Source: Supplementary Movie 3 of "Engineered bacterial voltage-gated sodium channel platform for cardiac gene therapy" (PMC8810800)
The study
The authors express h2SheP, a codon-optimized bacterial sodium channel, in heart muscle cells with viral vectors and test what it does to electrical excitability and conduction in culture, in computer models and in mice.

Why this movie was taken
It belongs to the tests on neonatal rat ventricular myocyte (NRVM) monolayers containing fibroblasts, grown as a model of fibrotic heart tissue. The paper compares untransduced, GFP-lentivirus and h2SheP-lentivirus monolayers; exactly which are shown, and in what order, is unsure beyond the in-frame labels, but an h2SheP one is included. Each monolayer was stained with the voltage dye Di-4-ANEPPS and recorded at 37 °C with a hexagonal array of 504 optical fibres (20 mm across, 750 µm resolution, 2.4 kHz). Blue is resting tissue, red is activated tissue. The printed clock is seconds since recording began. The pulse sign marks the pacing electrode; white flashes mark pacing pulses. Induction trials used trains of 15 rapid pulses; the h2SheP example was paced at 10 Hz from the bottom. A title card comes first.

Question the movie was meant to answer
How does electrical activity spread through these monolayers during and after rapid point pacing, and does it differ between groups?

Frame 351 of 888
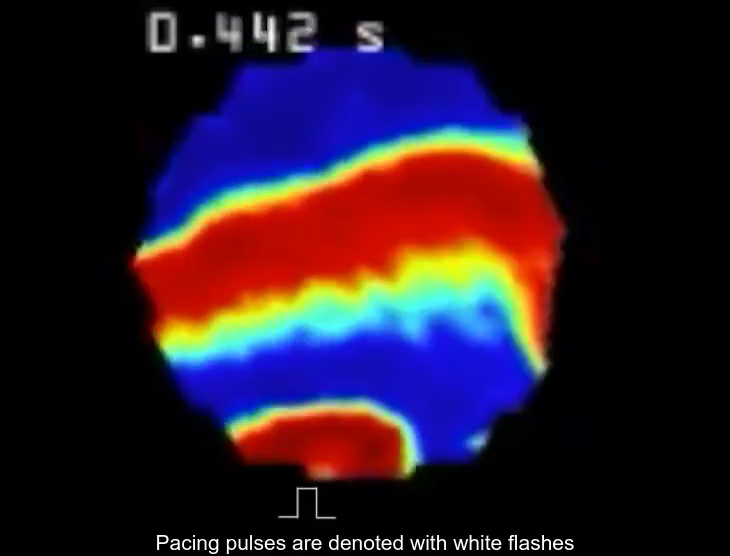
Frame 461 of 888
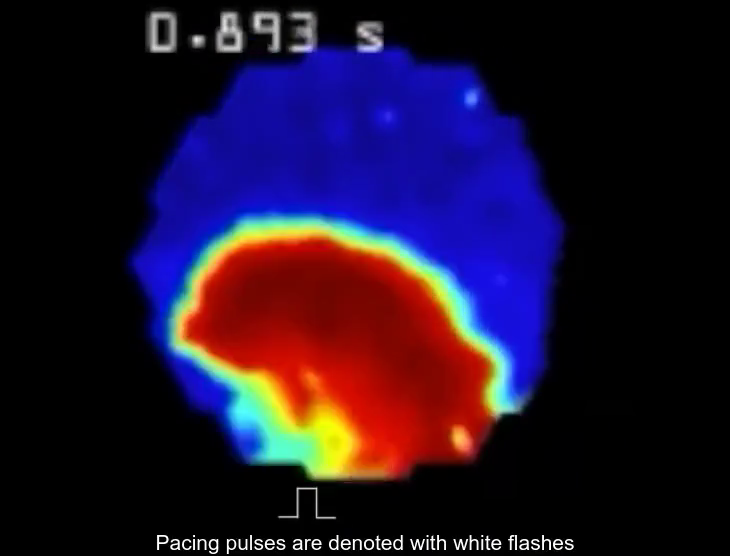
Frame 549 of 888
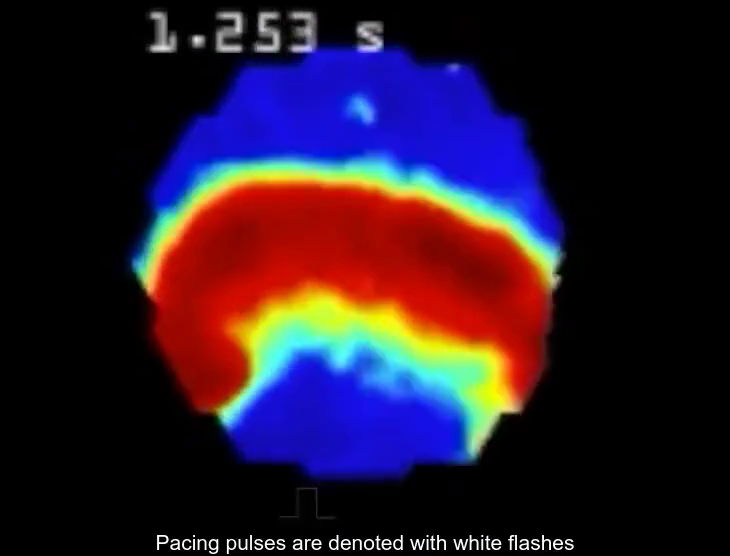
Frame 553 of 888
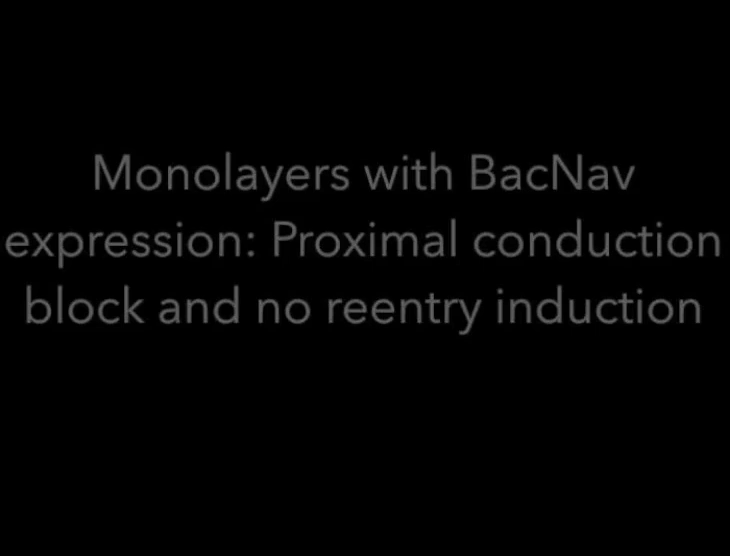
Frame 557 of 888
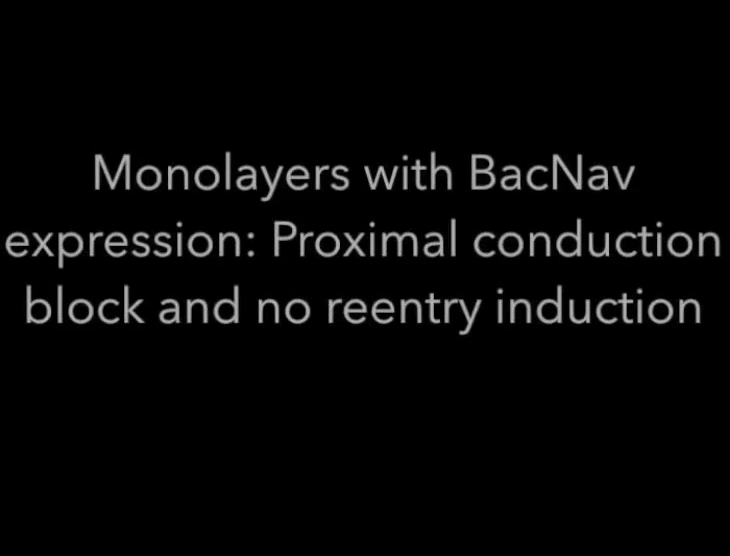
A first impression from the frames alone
BacNav fronts cross tissue rested more briefly than the tissue where the control front died. Seen: at 0.262 s the BacNav front follows the previous tail across a rested strip only about 3–4 mm deep and stays whole. At 15–17 cm/s that is roughly 20–25 ms of visible rest. In the control, left tissue rested about 60 ms before earlier waves, and the last front blocked there while the tissue ahead already read as rested (0.590 s). Known: sodium channels can lag behind voltage recovery. Inference: the main difference may be how soon after repolarization the tissue can be excited again, more than the faster conduction. The two sheets differ in pacing rate and possibly in coupling.

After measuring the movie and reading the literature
Treated heart sheet conducts after shorter rest
In one sheet of rat heart cells carrying a bacterial sodium channel, two of two fast-paced waves crossed tissue that had rested only about 24 ms, whereas in one untreated sheet one of five waves broke against tissue that had rested 40-90 ms; too little rest alone does not explain that break.

The deciding tests, premature pulses at matched intervals in several sheets of each group, cannot be run here: there is one BacNav and one control recording. A heart-cell sheet can look electrically quiet yet not be ready to fire. The first reader proposed that the BacNav sheet recovers sooner after each beat, and that this matters more than faster conduction.

The observation holds for this pair. I rebuilt the signal from the colours. At about 10 Hz, 2 of 2 short-rest BacNav fronts crossed far tissue rested a median 23-26 ms, at 15.5 cm/s and unbroken. At about 8 Hz, 4 of 5 paced control waves crossed the sheet, far tissue having rested about 67 ms. The fifth broke where rest at expected arrival was 40-49 ms. The ordering between sheets survives three repolarisation thresholds, and activation intervals, which need none, were 103-108 ms in BacNav and about 130 ms in control.

The inference is only partly right. Control tissue that conducted the same last wave had rested 40-66 ms, overlapping the failures, and a few control samples conducted at 30-50 ms. The tissue ahead of the dying lobe had conducted after about 52 ms one beat earlier, then rested beside the stalled lobe for about 90 ms before the other half-wave excited it. Failing against tissue able to fire suggests a weak source or poor coupling, in the slowest part of that sheet. At 60-70 ms rest, BacNav conducted at 20.0 against 10.2 cm/s, though those BacNav values come largely from a beat after a pause. Nor was the BacNav velocity curve flatter at matched rest. Recovery and speed cannot be ranked.

BacNav tissue has a limit: 2 of 6 pulses failed, both at electrode levels of 0.88-0.93; the 4 at 0.52 or below captured. In the paper, BacNav did not raise maximum capture rate, and 4 of 18 BacNav sheets still reentered.

The paper reports distal versus proximal block and credits excitability. Fig. 6 and Supplementary Fig. 9 were viewed; neither plots rest intervals, although Fig. 6 implies about 5 ms of visible rest at maximum rate in BacNav against 26-36 ms in controls, by my arithmetic. The 2016 paper shows this channel inactivates at more depolarised voltages than Nav1.5 and rescues depolarised sheets. That is a plausible cause, untested here. What is new is the rest-interval measurement, in one pair of sheets. Other movies could not test it.

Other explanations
1. Pure post-repolarisation refractoriness in control (first reader), ~12% alone: for, rest was slightly shorter at failure than on the beat before, and control CV rises from 8.8 cm/s at 30-60 ms to 12.9 at 105-135 ms; against, overlap with conducting tissue and a stall that outlasted rests that had conducted.
2. Local source-sink or coupling defect of this control sheet, independent of BacNav, ~25% as main cause: for, the block sits in the slowest zone, the isolated lobe is small (1-6 mm2 at 655-680 ms), rest at failure overlaps conducting tissue, and there is one block event in one sheet; against, the paper reports distal block with reentry in 16/27 and 19/35 control sheets versus reentry in 4/18 BacNav sheets.
3. Display artefact (per-fibre scaling, clipping, motion), ~5%: for, no contraction uncoupler is mentioned in the passage read and blue may hide residual depolarisation (Supp Fig 9d shows takeoff above baseline); against, ordering survives three thresholds and activation intervals need none.
4. Pacing-rate difference, ~3% alone: it explains why short rests were sampled in BacNav, not why they conducted; control distal tissue was never tested at 100 ms, so a lower failure interval in control remains possible.

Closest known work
Nearest opened besides the source: PMC5071848 (Nguyen 2016, passages read): same channel; inactivation more depolarised than Nav1.5 and rescue of conduction failure in depolarised or uncoupled Ex293 sheets. What is left as new: measured rest intervals before conducted and blocked fronts in heart-cell sheets under rapid pacing, in one pair of recordings.
PMC8810800 (source, opened): same recordings; distal versus proximal block, faster CV, longer APD, similar MCR; no rest-interval comparison.
PMC3564921 (opened, passages): NaV1.5/Kir2.1/Cx43 myofibroblasts restore CV and reduce arrhythmia complexity in rat co-culture across pacing rates; there the fibroblasts, not the myocytes, are modified.
PMC10907032 (abstract opening only): amiodarone inducing post-repolarisation refractoriness, in silico; the converse strategy.
PMC12055233 (abstract opening only): SCN10A-short gene therapy to increase sodium current; rest intervals not mentioned in what was read.

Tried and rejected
Event script returned nothing; rerun. Patch labelling lost the left lobe at 598-647 ms, so stall timing uses frames and activation times.
Idea that the block zone had uniquely short rest: rejected, 40-49 ms overlaps conducting tissue at 40-66 ms.
Idea, in my first draft, that BacNav flattens the velocity-versus-rest curve: dropped. Between 60-70 and 40-50 ms rest, CV fell 20.0 to 17.3 cm/s in BacNav and 10.2 to 9.3 in control, so BacNav is not flatter at matched rest.
Searches 21-23, 27-29, 34-36 returned no paper measuring rest-interval conduction after sodium-channel gene transfer in heart-cell sheets; titles and abstracts of open papers only.

